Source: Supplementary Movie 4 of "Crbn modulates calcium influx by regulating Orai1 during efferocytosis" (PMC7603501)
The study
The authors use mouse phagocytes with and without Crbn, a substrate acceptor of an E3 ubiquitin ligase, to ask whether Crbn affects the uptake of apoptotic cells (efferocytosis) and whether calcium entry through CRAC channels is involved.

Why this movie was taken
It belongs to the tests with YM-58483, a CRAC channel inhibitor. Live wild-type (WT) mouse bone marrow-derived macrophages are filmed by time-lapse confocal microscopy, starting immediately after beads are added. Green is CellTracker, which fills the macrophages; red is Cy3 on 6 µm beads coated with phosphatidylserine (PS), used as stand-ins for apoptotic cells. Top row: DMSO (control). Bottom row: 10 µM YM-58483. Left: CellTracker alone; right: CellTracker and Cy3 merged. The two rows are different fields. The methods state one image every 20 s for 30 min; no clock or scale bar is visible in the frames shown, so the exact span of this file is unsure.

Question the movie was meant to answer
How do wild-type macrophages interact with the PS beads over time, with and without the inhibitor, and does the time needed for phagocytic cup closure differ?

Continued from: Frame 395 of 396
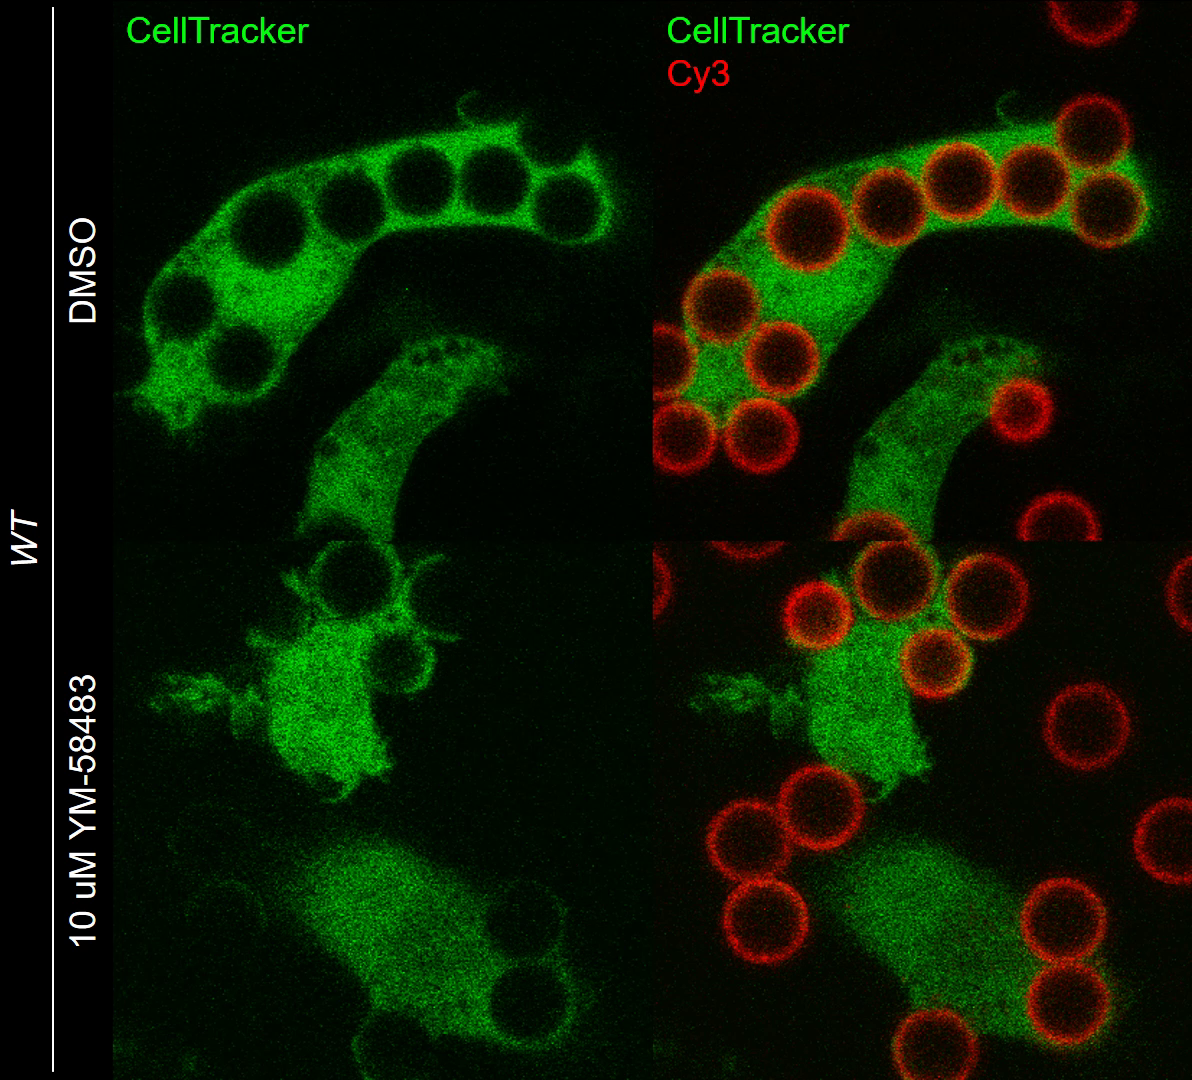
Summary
These macrophages recognise PS on the beads, push thin cytoplasmic sheets over it, probably by actin assembly, and may seal phagosomes. The file holds 87 distinct images; at 20 s each it spans about 29 min (4.4 s per frame). In DMSO, one macrophage has cups on several beads by frame 83 (about 6 min), when its front cup looks closed in plane, and it extends along a bead chain. By frame 279 (about 20 min) it surrounds eight beads in this plane and is drawing them together. One of these cups then reopens. Its neighbour ruffles, gains vacuoles and engulfs no bead visibly, though its far end hollows over a bead cut off by the field edge.

With YM-58483, the lower macrophage's first marked cup is a partial arc at frame 83 and still incomplete at 179; a thin outline lines all the edge in view by about frame 194 (14 min), though part of that bead lies outside the field. A second bead is better wrapped, and a flank bead touched from the start is outlined only at frames 324–347 (about 24–25 min). The upper macrophage ruffles throughout and forms clear cups late, by frames 279–395. Membrane can therefore follow PS under the inhibitor, but often late.

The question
The movie answers partly. Both conditions contact and wrap PS beads. By the authors' arrows, which are placed only to about the nearest minute, DMSO cups stay marked for 3–4 min (the front cup in frames 49–91), but the three inhibited cups for about 12, 9 and 6.5 min (frames 49–213, 95–213 and 307–394). This fits slower closure without CRAC entry. The rims suggest late starts and slow sealing more than slow spreading: the flank bead went from half to nearly fully outlined in about 4 min, like several DMSO cups, yet stayed marked. In related work, depleting phagocyte calcium prolonged PS-bead internalization, although such imaging could not separate cup extension from closure [PMC10313764].

The limits are strong. All marked DMSO cups probably belong to one cell and all inhibited ones to another. In the paper's Supplementary Movie 3, wild-type cups without the inhibitor stay marked for roughly 8–22 min, so this control cell is fast. One plane cannot prove sealing, calcium is not measured, and Crbn is not varied.

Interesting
1. The DMSO macrophage extends cups from bead to bead (frames 83–279), and the gap between its front bead and the chain then shrinks by about one bead diameter. Contiguous PS could guide membrane outward, making clustered corpses easier to clear. I am confident of the sequence, less so of the mechanism. Compare clustered with separated beads, with membrane and F-actin reporters.

2. The fifth chain bead is fully rimmed from about frame 194 to 303, then its cup opens until a third of its edge is bare, while a fine process rises from the lip. The bead stays sharp and its neighbours stay enclosed, so I think the cup had never sealed and retreated; it came after the authors stopped marking it. My confidence is moderate. Z-stacks with a membrane-impermeant probe would test whether such beads are exposed to the outside.

3. The other DMSO macrophage makes looped ruffles, and one can be followed as it narrows to a ring, sinks into the flank and leaves a vacuole (frames 297–395), which looks like macropinocytosis. It leaves the bead beside its tip unwrapped but hollows around one at its far end, so it is slow or selective rather than unable. The cause is speculative. Fluorescent dextran would identify macropinosomes, and receptor staining of the same cell with calcium imaging could link cell state to appetite.

